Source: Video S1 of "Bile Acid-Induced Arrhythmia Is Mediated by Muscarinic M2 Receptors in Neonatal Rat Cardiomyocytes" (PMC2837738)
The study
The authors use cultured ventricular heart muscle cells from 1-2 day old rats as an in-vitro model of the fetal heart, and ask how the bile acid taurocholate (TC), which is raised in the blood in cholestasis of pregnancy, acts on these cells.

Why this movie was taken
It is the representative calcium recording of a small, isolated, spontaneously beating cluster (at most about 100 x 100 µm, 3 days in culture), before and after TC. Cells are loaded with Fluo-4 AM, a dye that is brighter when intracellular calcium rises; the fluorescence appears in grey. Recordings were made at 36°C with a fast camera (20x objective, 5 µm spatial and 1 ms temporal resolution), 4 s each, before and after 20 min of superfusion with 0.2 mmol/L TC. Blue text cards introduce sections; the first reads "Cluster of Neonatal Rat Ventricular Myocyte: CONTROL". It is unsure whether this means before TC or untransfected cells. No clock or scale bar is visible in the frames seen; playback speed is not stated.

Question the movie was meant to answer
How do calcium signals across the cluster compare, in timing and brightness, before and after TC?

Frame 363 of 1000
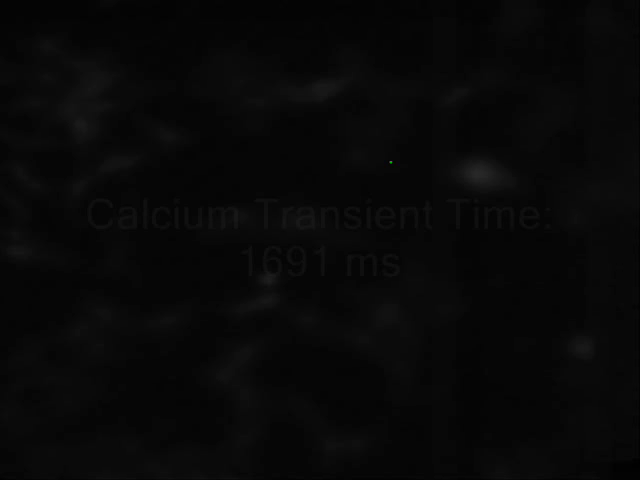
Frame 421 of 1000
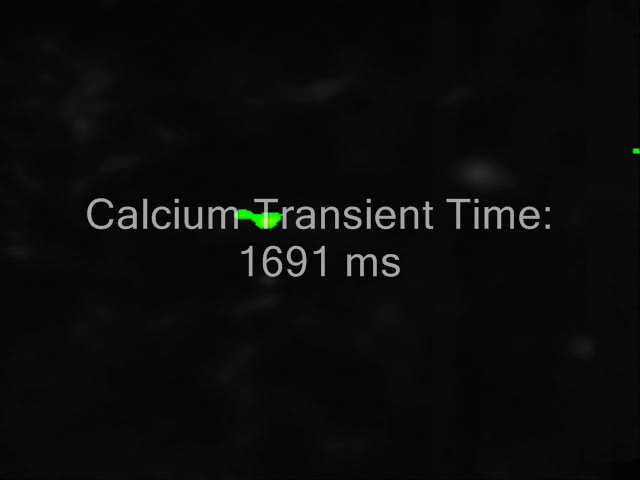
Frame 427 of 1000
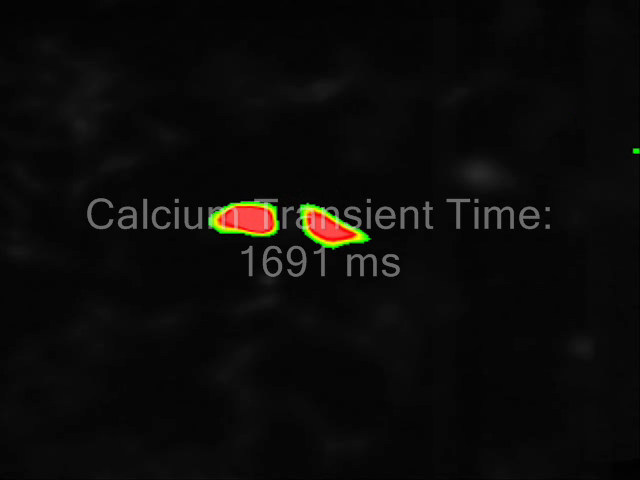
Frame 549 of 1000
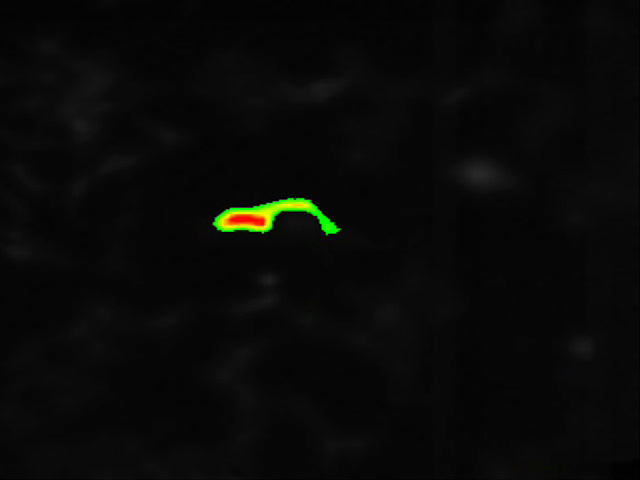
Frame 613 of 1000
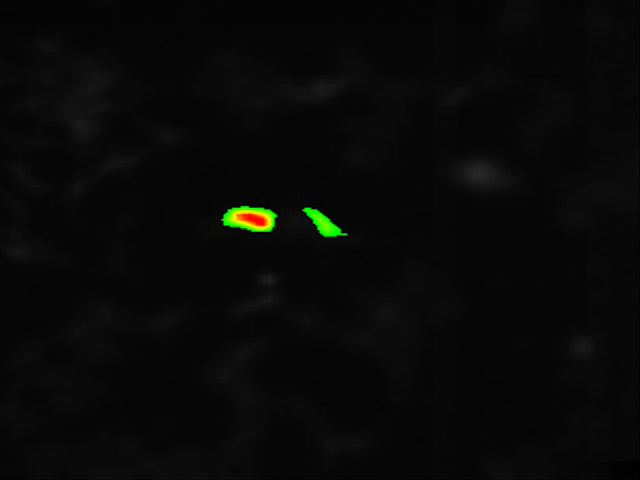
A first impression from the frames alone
The strand may beat briefly and regularly while its neighbours hold calcium high. Seen: signal at this place switches on at about 377, 461 and 543, so the two intervals are nearly equal (about 84 and 82 frames). The first two episodes each last about 38 frames, close to the 30-34 frames of control sites, while the flanking groups stay above cutoff from about 419-427 to the last view at 613. The strand is the clearest repeating element in the movie. Inference: taurocholate may not prolong calcium equally in all cells. The strand could be a pacemaker-like myocyte, or one with less M2 or better calcium removal, that keeps its own cycle. Caveat: there are only two intervals, lettering overlies the first event, and the first rise was slow and shifted sideways.

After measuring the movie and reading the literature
No proven steady beat in the treated strand
In one cluster of rat heart cells treated with a bile acid, a thin strand seems to light up three times at even intervals between two long-lit patches, but the three events differ in shape and place, so a separate regular beat is not shown.

The claim needs four tests: a true baseline between beats, one fixed place, regular timing, and a beat-like shape. The first cannot be run: the movie shows only a clipped colour overlay on a frozen grey picture. The other three came out mostly against it.

What is seen is one treated cluster. A left and a right body light up at about 419-425 and are still lit at 613, and a small upper patch between them lights three times. At fixed pixels the events run 381-405, 453-497 and 549-571, with centroid intervals of 83.1 and 83.9 frames, and the second rises while both bodies fade. This is the best evidence for the first reader. Random spacing would give intervals this equal in about 1% of cases, but only before allowing for the choice of region and measure; on the 10% scale it is 12%.

Place: the quoted onsets belong to different pixels. The first event is steady until frame 393, then jumps by about 25 pixels, more than any of eight control or siRNA blobs (at most 11), and ends beside the left body just before that body lights. The main strand is lit continuously from 423 to 527, as part of the right body, which meets one of the reader's refutation tests.

Timing: onset intervals are 72 and 96, durations 24, 44 and 22, and 0 of 138 three-run regions have equal onsets, though 53% have near-equal centroids.

Shape: the second event swells slowly in 48% of 23 blocks, against 0 of 760 control and siRNA blocks. The first and third rise at ordinary speed, which counts against my reading.

The most likely account, about 65%, is a shifting focal rise, then a slowly swelling edge of the right body, then patchy flicker as both decay. Movement and field-wide noise are not excluded; three distant blobs appear during the second event. No measurement here touches M2 level, calcium removal or pacemaking.

The source paper reports loss of calcium synchrony after taurocholate, citing this video, and Figure 6 plots brief irregular peaks and a prolonged rise. Figures 5b and S4 show small brief contractions at fairly even spacing. What remains new is one patch, three flashes, in one cluster. Raw four-second traces from the strand and both bodies would decide it.

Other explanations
A. A separate, regularly cycling cell. For: equal centroid and peak intervals; ordinary rise of events 1 and 3; neighbours fading in event 2. Against: two intervals only, unequal onsets and durations, slow event 2, moving event 1. About 8%; the pacemaker/low-M2/calcium-removal cause is wholly untested.

B. Movement or focus shift of a bright body across fixed pixels. For: sideways jump of about 25 px. Against: the left body's outline only shrinks slowly (top 202 to 208, bottom 236 to 231, frames 429-543). The fixed grey picture cannot show motion, so this is not excluded. About 15% as main cause.

C. Noise or field-wide baseline change crossing the cutoff. For: three distant blobs come on at 477-515, 485-513 and 487-501; one-off jumps at 395 and 523-527; siRNA blobs also jump by up to 11 px. Against: both bodies fall then, and the patch peaks earlier (479 against 491-495). About 12%.

D. Lettering. It hides part of event 1 after about 403, but the jump at 395 persists using only pixels above the letters. Not the cause.

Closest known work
Nearest opened: PMC2837738 (source). Same cells, dose and movie; reports desynchronised calcium with brief and prolonged rises. Left over: only the spatial detail that one small patch flashes three times between two sustained bodies in one cluster.

PMC5608194 (passages opened): TC in perfused neonatal rat heart; recalls in-vitro conduction slowing, early afterdepolarisations and re-entry under TC, with a proposed myofibroblast influence. Differs: electrical mapping, no strand-level calcium in the passages seen.

PMC5943481 (passages opened): bisphenol-A prolongs calcium transients and increases alternans and skipped beats in neonatal rat myocytes. Differs: other agent, paced monolayers.

PMC5940781 (opened for calcium terms): bile acids on cAMP and contraction; only reference-list hits, including Gorelik 2002 on TC and calcium dynamics, which my search did not find.

PMC517946 (opening only): independently beating myocytes before they couple.

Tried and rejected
Sub-cutoff signal from the grey picture: rejected, it is fixed. Frame-to-millisecond conversion from the on-screen 230/1691/232 ms: abandoned, the span meant is undefined and no playback rate is given. A control cycle to compare with: none, 0 of 8 sites repeat. Near-equal centroids as proof of rhythm: rejected, 53% of overlapping regions show it, 0 of 138 show equal onsets, and chance alone gives 12% at 10% tolerance. Second rise as spill from brighter neighbours: rejected, they were fading. My earlier comparison of jumps used 5 of 8 sites and gave at most 4.7 px; all 8 give at most 11.0 px, which weakens but does not remove the contrast with 25.6 px. Edge pixels as the cause of the slow second rise: rejected, 0 of 760 comparison blocks, edges included, is that slow.

